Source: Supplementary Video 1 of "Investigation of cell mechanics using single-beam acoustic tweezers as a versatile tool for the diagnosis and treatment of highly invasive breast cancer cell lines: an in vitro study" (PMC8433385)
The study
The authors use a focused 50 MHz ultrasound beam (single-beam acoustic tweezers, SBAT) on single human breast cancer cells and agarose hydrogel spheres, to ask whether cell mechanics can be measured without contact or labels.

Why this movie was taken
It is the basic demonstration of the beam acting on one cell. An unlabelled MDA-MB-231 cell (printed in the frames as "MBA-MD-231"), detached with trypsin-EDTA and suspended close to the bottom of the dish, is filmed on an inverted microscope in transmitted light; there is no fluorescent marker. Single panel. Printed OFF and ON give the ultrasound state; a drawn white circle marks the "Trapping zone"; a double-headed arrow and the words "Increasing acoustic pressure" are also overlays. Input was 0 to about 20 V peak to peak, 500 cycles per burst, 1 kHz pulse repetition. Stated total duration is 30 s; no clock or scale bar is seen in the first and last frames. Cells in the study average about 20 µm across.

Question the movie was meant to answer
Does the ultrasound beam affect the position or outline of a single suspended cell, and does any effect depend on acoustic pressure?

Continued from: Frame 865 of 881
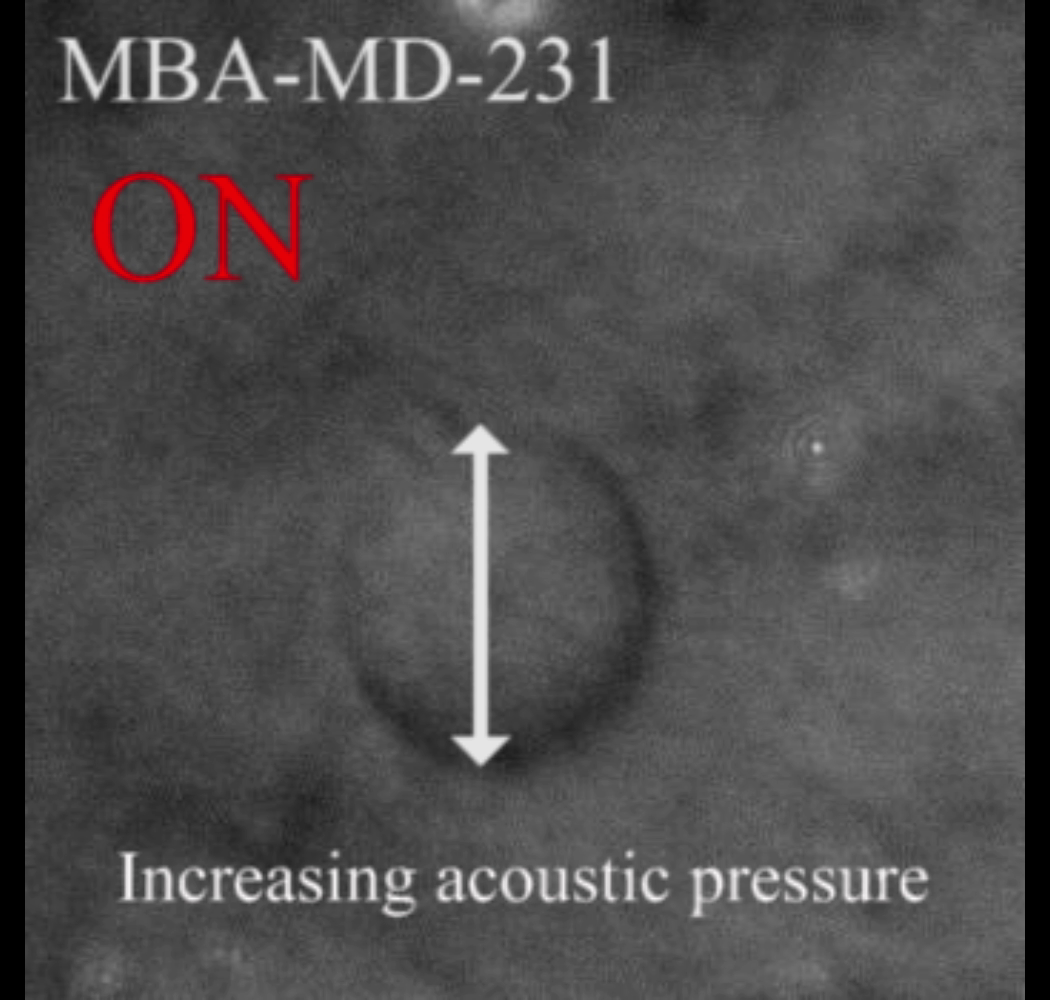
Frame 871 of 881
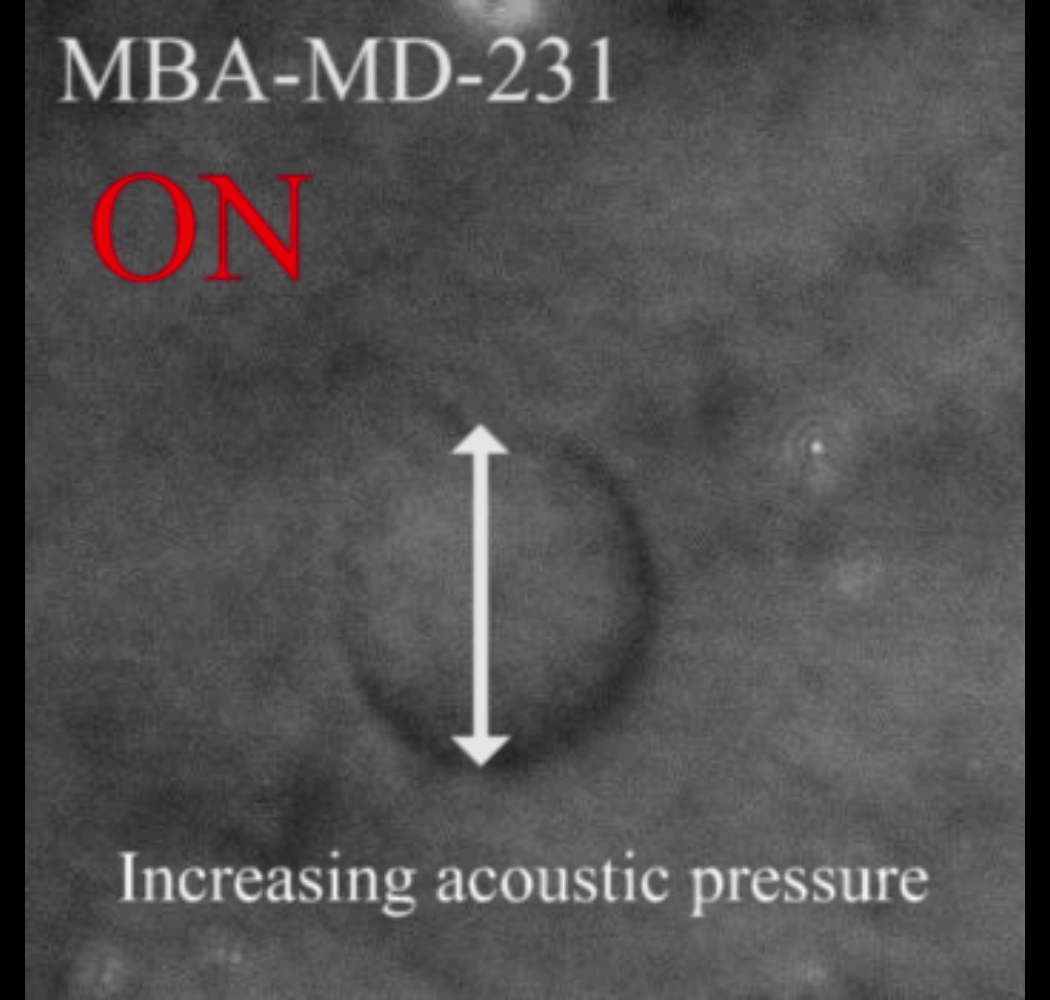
The trapped cell stays held and rounded over this 0.2 s. Its right margin stays where the last sideways shift left it, and the lower-left margin moves outward by less than 1% of the diameter, about 0.2 µm for a 20 µm cell, no more than diffusion or edge flicker could give. The right rim looks thinner as the field brightens slightly, so a small change in focus or light explains it better than movement of the membrane. The cell is therefore not being drawn back to its previous place; the forces on it appear to balance at the new one.

About 18 s of film have passed since the cell lengthened, and it has kept that rounded outline with no distinct bleb or accumulating change. Its cortex therefore probably still bears the load without progressive yielding. In related trapping work blebs appeared only above about 1.6 MPa (PMC4897707), so their absence fits a gentler load. With ultrasound still on, the frames cannot yet show whether the small strain would relax once the force is removed.

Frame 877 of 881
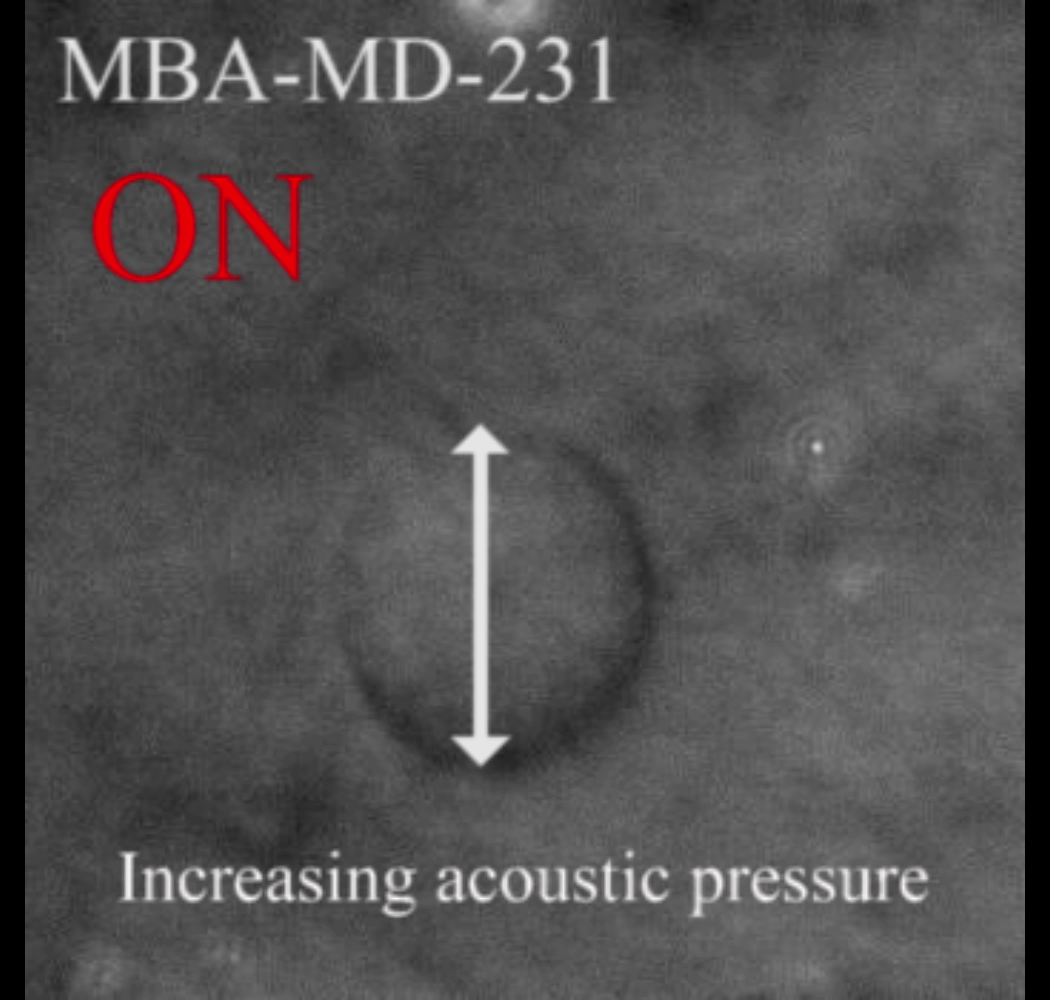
The trapped cell neither moves nor changes shape detectably over this 0.2 s, so the sideways forces on it still balance and its cortex shows no further yielding. Its right, lower and lower-left margins stay put within the usual flicker. The right rim looks thinner and crisper, but the rings around the stationary speck sharpen too, so this is better explained by focus than by the cell's edge being redrawn.

With only about a tenth of a second left and ultrasound still on, the movie is unlikely to show the cell being released, the simplest test of whether its strain is elastic and recovers. The beam's hold on the cell's position is well supported. The cell also became longer and narrower early in the labelled pressure increase and kept that shape, but without pressure values or a release this cannot be turned into a stiffness or a dose response. Flattening along the beam would be largely hidden in this view.

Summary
Trypsin detached this MDA-MB-231 cell, and its contractile actomyosin cortex probably holds it round. Focused ultrasound can pull such a cell toward the beam axis, while the cortex, cytoplasm and nucleus resist shape change. With ultrasound off, the cell stayed beside the trapping zone, slightly wider than long. The film then repeats one still through the switch to ON at about 6 s and cuts, at 6.8 s, to the cell inside the zone, about 0.7 of its diameter away; the capture itself, and its speed, are not shown. That trapped picture is also a repeated still until 10.9 s. When new images resume, under the pressure-increase label, the cell lengthens and narrows within about 0.8 s, its lower margin moving out by about 6% of the diameter, and it keeps that shape. From then on it moves mainly as a whole: about 7% of its diameter toward the speck from about 14.7 to 17.6 s, back from about 20 to 21 s, then slow drift, and a small sideways step near 29.3 s. No blebs were visible along the traceable edge. Release was not shown.

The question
The movie answers partly. The beam moves and holds the cell: it lies mostly outside the zone at frames 85 and 145, inside it at 199, and remains held in changing images from 319 through 877. It also very probably affects the outline. Between 319 and about 343 the lower margin moves out while the lower-right margin moves in and the upper-right margin ends where it began, which re-centring alone cannot give; the cell gains roughly 5% in length and loses about as much width. Rotation of a slightly oval cell is the main alternative, and the faint upper edge limits the measurement. Later movements change the fitted shape by no more than about 2%. Pressure dependence is not established: the change falls within the labelled increase, but no values, repeated steps or release are shown. In related work, transverse diameters of trapped MDA-MB-231 cells rose with pressure (PMC4897707).

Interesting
1. The cell goes from about a tenth wider than long at rest to about 6% longer than wide, and one axis shrinks as the other grows. Simple squeezing along the beam would widen both. This suggests an uneven sideways force, or a turning oval cell. Confidence is fairly high that the outline changed, low on the cause. A membrane dye with surface landmarks, side-view imaging and on-off steps would separate these, and recovery after release would show elasticity.

2. After lengthening, the cell keeps its shape for about 18 s of film while being carried back and forth, without visible blebs. The strain is therefore probably elastic and the cortex still attached to the membrane. Confidence is moderate for the absence of large blebs and strong creep, low for the mechanism. Labelling membrane and F-actin, then weakening actin or ezrin linkage, would test it.

3. The cell could be taken from its resting place without visible tethers, which suggests few strong adhesions. Confidence is moderate, because the moment of detachment is missing, and low that trypsin's cutting of adhesion proteins was the cause. Measuring the pressure needed for capture at increasing times after detachment, with or without integrin-blocking antibody, would test whether adhesion recovers. Continuous filming with tracer beads would give the capture speed and reveal any streaming.

